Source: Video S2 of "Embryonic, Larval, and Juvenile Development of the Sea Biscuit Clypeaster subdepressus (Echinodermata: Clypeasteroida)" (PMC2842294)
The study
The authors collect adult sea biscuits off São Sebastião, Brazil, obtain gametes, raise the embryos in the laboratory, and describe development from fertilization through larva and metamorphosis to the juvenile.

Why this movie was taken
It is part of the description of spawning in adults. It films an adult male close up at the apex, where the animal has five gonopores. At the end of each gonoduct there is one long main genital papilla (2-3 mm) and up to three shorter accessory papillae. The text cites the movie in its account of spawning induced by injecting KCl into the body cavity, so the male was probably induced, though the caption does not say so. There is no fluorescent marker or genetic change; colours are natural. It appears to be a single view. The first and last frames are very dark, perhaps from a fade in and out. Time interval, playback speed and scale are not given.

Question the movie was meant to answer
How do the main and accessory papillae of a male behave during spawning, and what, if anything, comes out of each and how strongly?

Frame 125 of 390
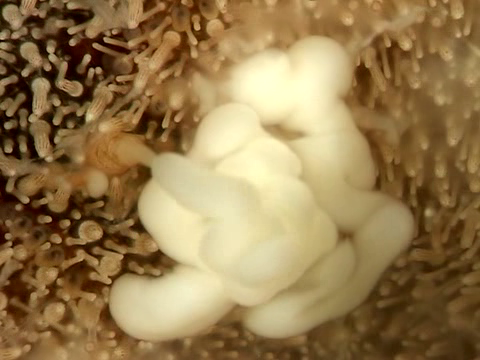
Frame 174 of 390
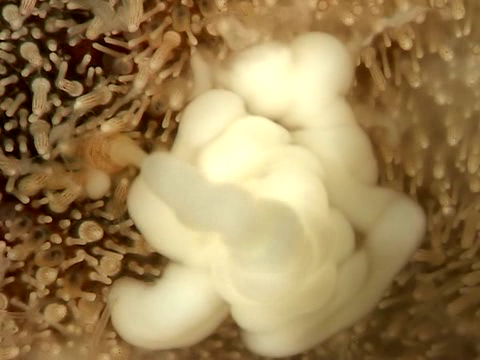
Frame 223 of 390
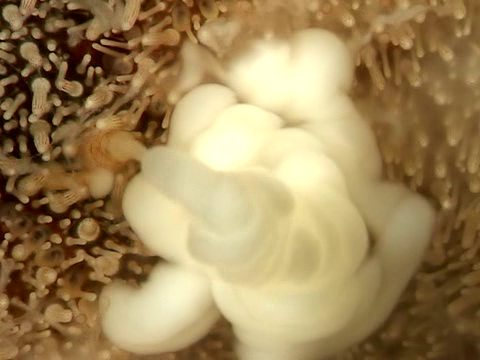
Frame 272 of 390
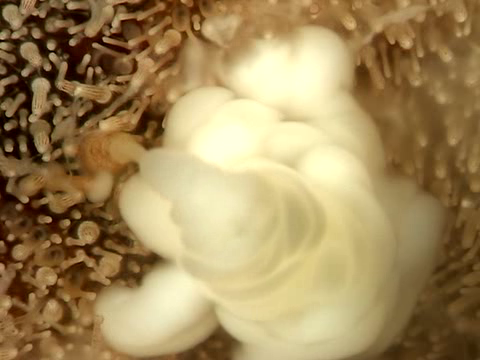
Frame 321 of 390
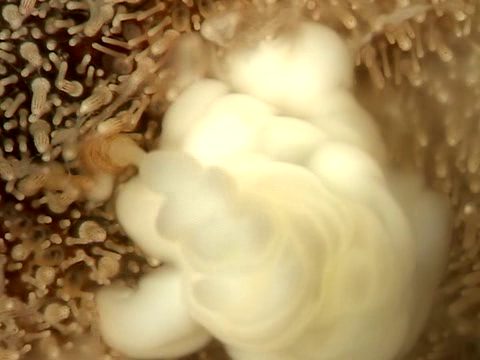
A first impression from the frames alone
One of the oldest semen lobes frays and seems to lose volume at one edge. Frames: early on, two smooth round lobes sit side by side. From about frame 90 the one nearer the papilla loses its round margin, looks smaller and develops a ragged, streaked edge among the spines, while its neighbour stays smooth. The notes treat these lobes as nearly static. Inference: semen may be eroding or draining there first. Ciliary currents on echinoid spines and skin are known from other work and could be stripping sperm off locally, making the spine field part of the dispersal mechanism. The one-sidedness argues against simple ageing. Focus change or spines showing through could mimic it.

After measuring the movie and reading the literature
Old semen lobe shifts and spreads, not eroding
In one film of a spawning male sea biscuit, an old lobe of semen looks frayed beside the spines, but its outline moves outward along most of its free margin and moves inward only at the lower left, so the film gives no good evidence that sperm is being stripped away there.

What could not be tested comes first: flow beside the edge, ciliary arrest and focus through depth. One test also went against my earlier explanation. The soft top edge remains when nothing moving covers it, so overlay is only part of the answer.

A male sea biscuit piles up thick semen. The first reader saw one old lobe fray beside the spines and suggested that semen was eroding or draining there, perhaps stripped by cilia. There is one such lobe in one movie.

The frayed look is there, but local. With neither flap nor tube foot on the edge, it is clearly wider in 1 of 7 directions, the top, from 5.5 to about 12.5 pixels; the left blurs mainly after frame 331. The neighbour's edge width hardly changes in 4 of 4 directions, although another measure finds one broad side on it.

Loss of volume is not confirmed. The lobe edge moves outward in 6 of 8 directions, and at a fixed brightness 17 of 1343 pixels are lost against 828 gained. A synthetic retreat of two pixels loses 125. These are areas, not volumes. Against this, the lower left moves inward by 12-14 pixels, bright pixels on the left flank fall (89 of 137 lost, 58 gained), and brightness drops slightly late, in the neighbour as well.

The reading that fits best, at about 65%, is that the growing heap pushes the lobe up and outward. At the lower left a semen strand buckles and is displaced while new semen arrives, at the same time as the retreat starts. Pushing is inferred. Passing objects add to the ragged look: a pale flap that widens the upper-left edge until it leaves at frames 160-200, a spine-like tip at the top, and a knob-ended appendage, by form a tube foot, crossing in three bouts. Local defocus or thin semen haze may contribute, since detail is lost in a ring round the heap. Slight mixing is not excluded.

Video S1 shows eggs, so repeatability is not testable. All panels of Fig 1 were opened; neither it nor the text passages read describe this edge. Viscous piles and strings of gametes on spawning animals are known (PMC3786907). What remains new is only a tube foot crossing semen in one animal, with no shown effect on dispersal.

Verdict: apparent erosion is mostly displacement, spreading and overlay. Ciliary stripping is untested and unsupported.

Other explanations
1. Sperm stripped or drained locally, by cilia or otherwise, about 7% (cilia specifically about 3%, untested). For: lower-left retreat of 12-14 px, loss of bright left-flank pixels (89 of 137), late blurring of the left edge. Against: outward movement in 6 of 8 directions; no plume or moving particles seen; the retreat coincides with strand displacement. 
2. Overlay by flap and tube foot as the sole cause, about 10%. For: flap-on widening at 105 deg and the streaks. Against: softness at the top with neither present. 
3. Local defocus as main cause of the soft top, about 10%; as a contributor, about 50%. For: right spine detail falls 4.5 -> 2.6 as the heap grows, distant left detail constant. Against: one view cannot test it; the neighbour's top is not blurred. 
4. Thin semen haze between spines, about 5% as main cause, about 25% as contributor. For: detail loss rings the heap; milky spines in Fig 1A. Against: inseparable from defocus or glare here. 
5. Compression, interlace or display artefact, about 3%. For: blocks and comb lines. Against: the edge shift lasts for hundreds of frames.

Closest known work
Nearest: PMC3786907 (opened) states that gametes of free-spawning invertebrates come out in a viscous fluid that, under steady flow, forms piles on the animal or clumps and strings, releasing gametes over time. Same: a persistent pile and a strand. Differs: green sea urchin fertilization under water flow; no lobe edge, cilia or tube feet in the passages read. PMC2842294 (source, opened): same movie, trapping in skin mucus discussed. PMC8034357 (opened by keyword): field spawning behaviour; returned passages do not treat semen heaps. Five searches gave no match on semen stripping. Left as new: only the tube foot crossings, n = 3 bouts in one animal, with no shown effect.

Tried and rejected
Overlay as the sole cause (my first claim): rejected, the top edge stays soft uncovered. Growth everywhere: rejected, 195 deg retreats. Frame drift: under 1 px after f60. Frame-wide refocus: left detail constant. Brightness change mimicking growth: ratio area agrees. Lasting furrow from the tube foot: none seen. Foot-detector hit at f13-18: next to the fade-in, discarded.

